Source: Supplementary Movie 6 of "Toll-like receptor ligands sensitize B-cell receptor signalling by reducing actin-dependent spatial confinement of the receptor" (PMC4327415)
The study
The authors track single B-cell antigen receptors (BCRs) on living mouse B cells and test how Toll-like receptor ligands and the actin cytoskeleton affect receptor movement and signalling.

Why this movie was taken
It belongs to the test of cofilin, an actin-severing protein. Primary mouse splenic B cells were cultured overnight with BAFF plus LPS, then given cell-permeable M/W peptides that block cofilin binding to F-actin, or control Q peptide; this movie is presumably M/W, but no label confirms it. Cells sat on anti-MHCII-coated coverslips. Bright spots are Qdots (655 nm) on sparsely labelled surface IgM BCRs, mainly single receptors; Qdots can blink. Two panels apparently show the same field: left, fluorescence alone; right, the same with computed tracks drawn on top. Track colours probably give the motion class (cyan free; blue probably confined, though the printed figures use red for confined). The stated recording is about 10 s at 33 frames per second on an epifluorescence microscope; no clock or scale bar is visible.

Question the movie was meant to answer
How do individual BCRs move on LPS-cultured B cells when cofilin-mediated actin severing is blocked?

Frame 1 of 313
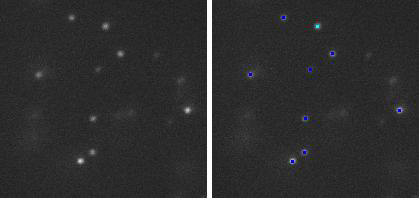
Each sharp spot is a Qdot reporting, in most cases, one IgM B-cell receptor (BCR) in the plasma membrane of a living splenic B cell held on anti-MHCII. The unlabelled membrane, cytoplasm and actin are invisible, and most of the cell's BCRs carry no Qdot. In B cells generally, the cortical actin network just beneath the membrane acts as a set of fences: receptors diffuse within small compartments and cross when filaments turn over. Cofilin severs those filaments, and other work links TLR signalling to cofilin activation, which should loosen the fences and let BCRs roam and meet partners that support signalling. If the M/W peptide is present, cofilin cannot bind F-actin, so LPS-cultured cells would be expected to keep a more stable cortex and slower, more confined BCRs.

At this starting moment, nine well-separated receptors are being tracked, with no obvious large BCR cluster. One track is marked as free and eight carry the other class, probably confined, but those labels presumably come from whole trajectories; a single frame shows positions, not mobility. Fainter, blurred signals are untracked and probably come from Qdots out of focus, perhaps on membrane away from the coverslip. The distance each receptor explores next will be the readout.

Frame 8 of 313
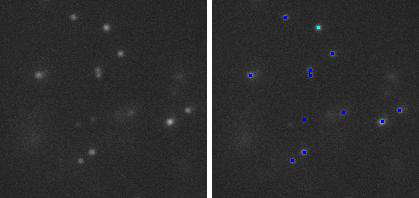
Over roughly 0.2 s, most of these receptors stay within about a spot's width of where they started, as expected if the cortical actin under the membrane holds each BCR in a small compartment. That time is too short to separate confinement from slow diffusion. The receptor classed as free has moved no farther than some of the others.

The larger changes are in Qdot emission. The lower-middle receptor brightens, goes dark, then reappears faintly at nearly the same place. A dim spot on its left might suggest a jump, but both are visible now, so they are probably separate Qdots. Near the far-right receptor, a faint signal sharpens and brightens almost in place, so my earlier out-of-focus explanation does not fit that one.

The central receptor position now resolves into two tracked spots, just under a spot's width apart. They could be neighbouring BCRs with alternately blinking Qdots, or a second receptor drifting in; their closeness does not show that they are bound together.

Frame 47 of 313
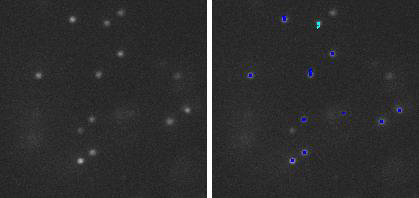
Over about 1.2 s the receptors begin to separate by mobility. Most stay within about a spot's width, and the two lowest Qdots dim at different times yet recover in place, so their BCRs barely moved meanwhile. The uppermost receptor wavers back and forth without escaping, as expected for diffusion inside a compartment of the cortical actin.

The receptor classed as free lingers until the last 0.2 s, then shifts by roughly a spot's width. It may have hopped an actin fence or simply diffused; an untracked spot appearing nearby makes a linking error possible, though less likely. The dim untracked spot left of the lower-middle receptor moves away from it by rather more than a spot's width. If that is a BCR, the tracks miss some of the most mobile receptors.

The central pair shows two spots together for most of the first second, then closes toward one late on. Neighbouring BCRs with blinking Qdots fit better than stable merging. Overall low mobility fits a stable cortex under cofilin blockade, but anchoring or control-cell confinement could look the same.

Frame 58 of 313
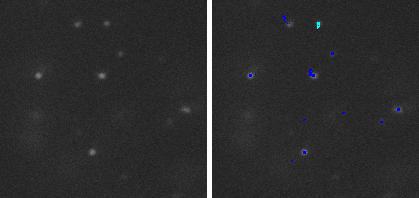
Over about 0.3 s, the uppermost BCR and the central pair show that the confinement is leaky or incomplete. The uppermost tracked receptor slides steadily to one side and toward the cell's centre, ending about one and a half spot widths from its start. The Qdot goes dark briefly late in the move and reappears farther along, where its drawn track stops short. This weakens my earlier compartment reading for this receptor. It may have passed through a gap in the cortical actin, but slow diffusion or local membrane drift would look the same.

The two central Qdots overlap in a single spot for roughly 0.1 s, about twice as bright as either alone, then a spot emerges to the side. The receptors have probably crossed within the optical blur, which does not show that they bound. Their other neighbours hold still, so the whole cell did not shift.

The receptor classed as free dims and recovers in place, so class labels cannot be read as motion at each moment.

Several other Qdots fade at different times, and one of the lowest pair flares before going dark. This is probably blinking rather than receptor loss. Markers left on dark spots say nothing about where those BCRs are.

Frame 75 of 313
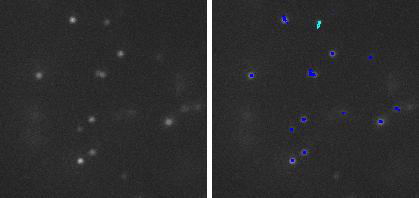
Over about 0.5 s, the uppermost BCR reverses its excursion. In roughly the first 0.2 s it slides back to near its starting position, then stays there as its Qdot brightens. I over-read the earlier slide as leaky confinement: an out-and-back path better fits diffusion within a larger compartment or on a loose tether, although free diffusion can also return by chance.

The central pair repeatedly resolves into two touching spots lying side by side, whereas in the first second one lay above the other. Two fixed Qdots blinking alternately could not turn their axis like this, so at least one of these BCRs has probably moved by about a spot's width, unless a further Qdot is present.

Elsewhere, Qdot emission changes more than receptor position. The lower-middle BCR reappears at its waiting track marker, the lowest pair stays fixed, and the receptor classed as free goes dark and returns in place. A Qdot beyond it shines briefly while both are visible, so that is a separate label.

This low mobility still fits a stable actin cortex, but cannot isolate cofilin's contribution without the Q-peptide control.

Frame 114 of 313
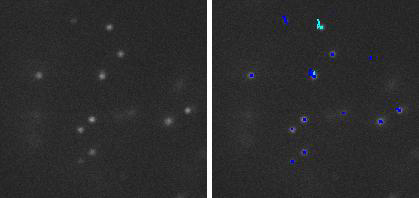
The receptor classed as free now begins to earn that label: over about 1.2 s it roams farther than most neighbouring BCRs. It first shifts away from the central receptors, drifts back, then in the last 0.2 s steps toward them and sideways, ending about a spot's width from where the interval began, on membrane its track had not covered. It may have crossed a gap in the cortical actin or simply diffused without meeting a fence; one path cannot decide.

Most other BCRs hold position through Qdot blinking. The left member of the lower-middle pair is dark for at least 0.6 s yet reappears at its marker, showing little net displacement, though it could have moved and returned.

The central pair swings from lying side by side to one above the other again, and a second track, classed as free, starts there. Both spots are lit in each arrangement, so the two receptors probably move relative to one another within a spot's width or so; swaps between such close emitters could still distort the tracks. A mostly confined population with a mobile minority is compatible with blocked severing, but does not prove it.

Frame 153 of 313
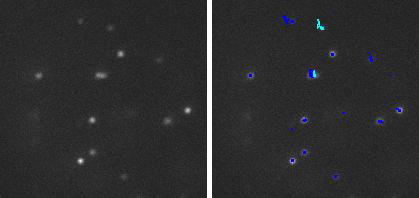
Mobility changes hands among the receptors over about 1.2 s. The uppermost BCR holds still for the first half, then drifts steadily toward the receptor classed as free, ending rather more than a spot's width away on membrane outside its drawn path. A small compartment or short tether now looks less likely for this receptor; a slow random walk or passage through a cortical gap fits as well. The receptor classed as free, by contrast, stays close to where it stepped last time, as a hop into a new compartment would predict, though a chance pause is possible.

A dim BCR at the upper right reappears about a spot's width from its marker, then returns within 0.6 s. The left member of the lower-middle pair shifts by about a spot's width while its marker stays behind, then darkens. Tracks can therefore understate movement.

The central pair swings back to side by side, with two touching spots lit together. That confirms two Qdots and supports movement of the receptors relative to each other. Most others blink in place, so BCR motion remains restricted but not frozen.

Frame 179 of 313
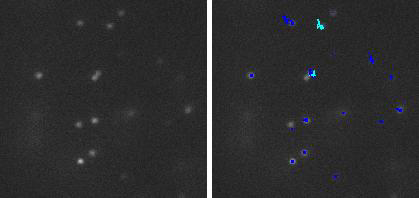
Over about 0.8 s, the clearest movement is in the central group of BCRs. The two touching Qdots, previously side by side, give way to one spot. They then draw apart again into a tilted pair whose lower member ends roughly half a spot outside the drawn tracks, toward the lower-middle BCRs. The separation grows through intermediate positions over about 0.3 s and then persists, so one receptor has probably diffused there; a third Qdot switching on would be expected to appear abruptly at its final place.

The two receptors that shifted earlier, the uppermost one and the one classed as free, now largely hold their new positions. Brief relocations followed by pauses fit occasional hops between cortical actin compartments, though chance diffusion remains possible.

The left lower-middle BCR reappears about a spot's width from its lagging marker and returns near there after another dark spell, supporting a real displacement. Its partner makes a smaller step and stays. Most others blink in place, so restricted mobility still prevails, without showing that cofilin blockade causes it.

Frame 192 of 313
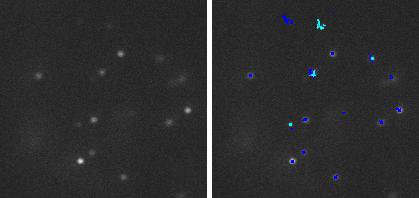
Over about 0.4 s, the clearest mover is a central BCR. A single central spot, at first lower and off the tracks, travels through a series of intermediate positions to the far side of the group in about 0.3 s, covering roughly a spot's width. A dim remnant stays behind on the other side. Gradual travel fits diffusion of the receptor away from its neighbour, as I favoured last time, although the first part could include a hand-over between the two Qdots.

The other BCRs stay largely restricted. The receptor classed as free moves roughly half a spot away from the uppermost one in the first 0.1 s, pauses, then slides back by the end. This fits local exploration of its new patch of membrane, perhaps a cortical actin compartment, although tracking noise contributes at that scale. A receptor between the central group and the upper-right BCR, and another at the lower right, become bright again exactly at their waiting markers, showing little net displacement while dark.

New tracks classed as free start on the left lower-middle and upper-right BCRs, both previously given the other class, with no obvious jump. They are probably restarted tracks of the same receptors, so counting labels would overstate a mobile minority.

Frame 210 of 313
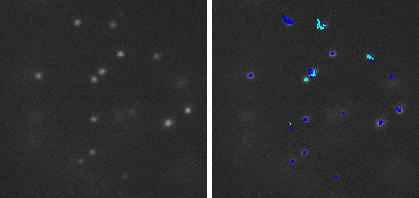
Over about 0.5 s the central pair of BCRs ends up clearly apart. A second spot lights up on the far side of the group while the first is visible, and the two now lie more than two spot widths apart, about twice their distance when they last showed together. One receptor had already slid away; the other, unseen during a dark spell, has also probably moved outward. Such free parting argues against a stable complex, and shows that not every BCR here is tightly held by the cortical actin.

Elsewhere the BCRs make short excursions without travelling far. The uppermost receptor lights up again at the advanced end of its path and stays near there, so its earlier relocation has persisted. The upper-right receptor shifts about half a spot in roughly the first 0.2 s, then wavers, and returns near that new position after a dark spell.

The receptor classed as free is lost for about 0.3 s, then reappears about half a spot farther from the uppermost one. Its new track carries the other class, though it is probably the same molecule, so class again depends on how tracks are cut. Most other BCRs blink in place.

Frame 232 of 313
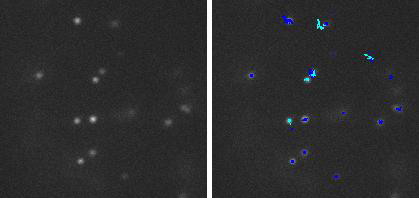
Over about 0.7 s, two BCRs explore nearby membrane while most stay put. The uppermost receptor retreats by most of a spot's width in roughly the first 0.3 s, coming close to where it lay before its relocation, then slides back as its Qdot brightens. It has therefore not been locked into a new patch; a wider cortical actin compartment or plain slow diffusion fits better than a one-way hop. The upper-right receptor shifts about a spot's width toward the uppermost one by mid-interval, lengthening its track, then goes dark, so its later position is unknown.

The left lower-middle receptor lights up, blinks off and returns, now about two spot widths from its original marker. Its displacement has therefore lasted and grown, unless this is a second Qdot.

The two central Qdots stay visible together for most of the interval, steadily about two spot widths apart. Late on, the far-right signal becomes elongated, suggesting two overlapping Qdots or a small receptor movement. Overall, most BCRs make restricted excursions, still compatible with a stable cortex but not specific to cofilin blockade.

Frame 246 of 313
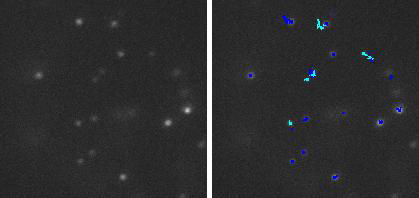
Over about 0.4 s, the upper-right BCR makes the clearest excursion. Dark for most of the first 0.3 s, it reappears near the advanced end of its path, then slips roughly half a spot farther toward the uppermost receptor, leaving it nearly two spot widths from where its drawn track begins. Moving this far while retaining its direction fits slow diffusion across its patch, or passage through a gap in the cortical actin; no return shows a boundary yet.

At the far right, overlapping spots give way to the original alone, then mainly its dimmer partner, then the original again. This supports overlapping Qdots over the small receptor movement I also considered, so track wander there would exaggerate mobility.

The uppermost and left lower-middle BCRs each shift by about half a spot and then back. The left lowest and lower-right BCRs blink back in place, and the central pair dims without separating or merging. Most receptors therefore remain restricted, still without isolating cofilin's role.

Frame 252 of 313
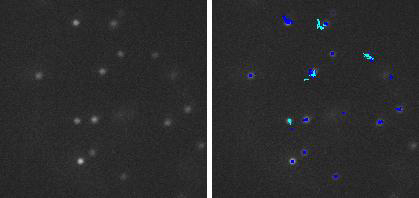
Over about 0.2 s, the two BCRs that had strayed farthest both turn back. The upper-right receptor reverses the advance I read as directional, sliding about half a spot back along its path, mostly within the first 0.15 s. The return fits exploration of a bounded patch of membrane, perhaps a cortical actin compartment or a short tether, and weakens the gap-crossing reading, although a random walk can also double back. The uppermost receptor goes nearly dark for under 0.1 s, reappears about a third of a spot back toward its start, then edges along the side of its drawn path.

The central pair changes by emission. The lower Qdot goes dark and stays dark, while the upper one fades almost completely, then brightens in place, so the two blink independently and their receptors show no net approach. The BCR between the central and uppermost groups blinks off and returns in place, as does the left lowest one. Short, reversible excursions remain compatible with a stable cortex, without attributing it to cofilin blockade.

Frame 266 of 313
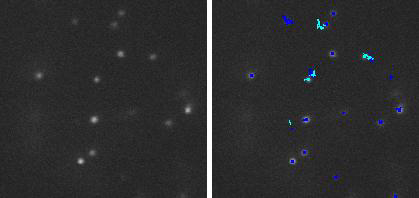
Over about 0.4 s, the upper-right BCR crosses its patch of membrane again without leaving it. It slips most of a spot's width farther back toward its start by mid-interval, then reverses and covers about the same distance toward the uppermost receptor, mostly in the last 0.15 s. Repeated doubling back over the same ground fits diffusion inside a fairly wide cortical actin compartment better than a very short tether, although an unbounded random walk could do the same for this long. The uppermost receptor also wavers by up to half a spot with no net displacement.

In the central pair, the lower Qdot relights at its own waiting track, so my "stays dark" described only a pause. While both are visible, the upper receptor slides about half a spot toward the lower, the first narrowing of the gap since they parted. Both are then nearly dark, and only the lower returns.

The left lowest BCR and the one beyond the receptor first classed as free relight in place, while the left lower-middle goes dark. Restriction therefore persists, with cofilin's role still untested here.

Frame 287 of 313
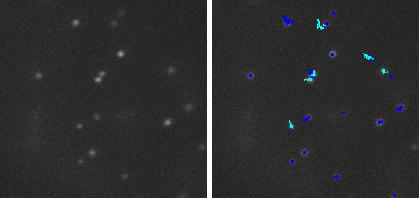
Over about 0.6 s, the left lower-middle BCR retraces much of its earlier displacement. It relights within the first 0.1 s more than half a spot back from where it went dark, then creeps roughly another half a spot toward its original marker before settling. A partial return fits slow exploration of a bounded patch of membrane, perhaps a wide cortical actin compartment. Its partner holds still until the last 0.1 s, then appears dimly about half a spot away. That could be a quick step or a different Qdot.

A BCR beyond the upper-right one lights up halfway through, about a spot's width from a long-dark marker, and starts a track classed as free. It wavers over less than half a spot, so either this receptor moved while dark or it is another label.

The upper Qdot of the central pair relights, and the two touch but remain resolvable, clearly closer than when they were farthest apart. At the far right, only the dim partner remains, again favouring two Qdots. Most others blink in place, so restriction persists, without showing that cofilin blockade causes it.

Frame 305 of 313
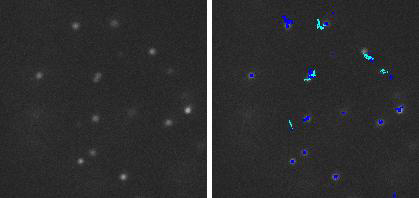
Over about 0.5 s, several BCRs reach new membrane nearby, but none travels far. The uppermost receptor creeps roughly a third of a spot onto ground its track had not covered, mostly in the first 0.4 s, then pauses. The upper-right one relights along its path and, in the last 0.2 s, slips more than half a spot onward, beyond its drawn track. This weakens my fixed-patch reading: its cortical actin compartment may be wider, leaky or shifting, or it may simply diffuse slowly.

The lower-middle partner brightens where it appeared dimly, then slides partway back, favouring receptor movement over a different Qdot.

In the central pair, the upper spot slides about two-thirds of a spot toward the lower, so the two close to an overlapping, elongated signal. The shift passes through intermediate positions while both are lit, so the receptors have probably approached; proximity is still not binding, since they parted freely before.

Most others blink in place. Confinement is therefore strong but not absolute, as a stable cortex could produce; attributing it to cofilin blockade still needs the Q-peptide control.

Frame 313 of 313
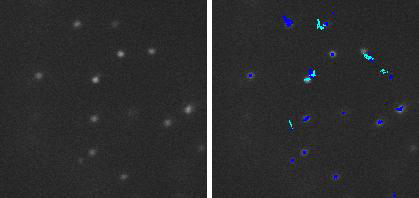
Over the last 0.25 s or so, the BCRs stay close to their established positions while their Qdots blink. The uppermost receptor is the clearest mover: its Qdot nearly goes dark, then relights about half a spot back over its earlier path, reversing its last advance. The upper-right receptor holds the new ground it reached, so it has not yet met an evident boundary.

In the central pair, the upper Qdot fades while the lower brightens, having shifted slightly outward on its own track. Before fading, the upper spot stayed at its advanced position, so the approach I suggested last time was probably real and has not become a merger. The BCR between the central and uppermost groups, the leftmost one and a neighbour beyond the receptor first classed as free all relight at their markers.

Across the recording, many receptors hold within a fraction of a spot's width, while a few wander slowly over about two or more. A stable actin cortex could produce this, but whether cofilin blockade does requires the Q-peptide comparison, and the peptide here remains unconfirmed.

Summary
In B cells, the cortical actin network is thought to fence membrane proteins, so B-cell receptors (BCRs) diffuse within compartments and escape as filaments are severed or turn over. Cofilin does the severing; depleting it should prolong such barriers (PMC8076898). Actin is unlabelled here; Qdots report sparse IgM BCRs.

Over about 9.5 s, several BCRs hardly moved: the leftmost, the one between the central and uppermost groups, and the lowest pair stayed within about a tenth of a spot's width through repeated blinking (one width, at half brightness, is probably 0.25–0.3 µm). A minority wandered slowly, ranging over about two to two and a half widths. The first receptor classed as free shifted to new membrane by 3.4 s and settled nearly two widths from its start. The uppermost reversed an early excursion by 2.2 s, relocated by 4.6 s, came most of the way back near 6.6 s, then wavered. The left lower-middle one wandered both ways. The upper-right one turned back near 7.6 s, then advanced by 9.2 s. The two central BCRs changed their relative arrangement, parted to more than two widths by about 6 s, then approached again. Fixed neighbours exclude whole-cell drift.

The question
This movie answers the question partly. It shows how the BCRs move: many near-stationary, with a few slow wanderers. Frames 1, 75, 192, 252 and 313 show this when compared, with excursions at 114, 153, 210 and 305. A typical one-second displacement is about a quarter of a spot's width, against roughly 0.4–0.9 in the study's movie of an LPS-cultured cell and 0.1–0.4 in its BAFF-only cell. Low mobility despite LPS is what a stable cortex under cofilin blockade predicts. The movie cannot show that blockade causes it: each movie shows one cell, the M/W peptide is unconfirmed, no Q-peptide cell is shown, and actin is invisible. Anchoring, or Qdots stuck to the coverslip, could also hold spots still, and Qdots themselves slow BCRs (PMC5595841). Class labels are weak evidence, because tracks stop at blinks, restart in another class and miss some movement.

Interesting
1. Near-immobile and wandering BCRs coexist within a few spot widths. The cortex may be patchy, or some receptors anchored. The contrast is clear; its cause is uncertain, and Qdots on glass must be excluded. Tracking with labelled F-actin, brief latrunculin treatment and cell-free Qdot controls would test this.

2. The first free-classed receptor moves in steps with pauses between, as hops between compartments would predict, whereas the uppermost one returns most of the way over its path, as in a wide compartment. I have low confidence, since random walks also pause and reverse. Faster imaging with small non-blinking labels, compared with simulated diffusion, could detect real barriers.

3. Two central Qdots circle within a spot's width or so for about 5 s, part to more than two widths, then approach again. They may share a leaky membrane domain or be chance neighbours. Separate emitters and the parting are fairly certain; association is not shown, and a third Qdot is possible. Two-colour monovalent labelling could test for correlated motion and more close pairs than chance predicts.

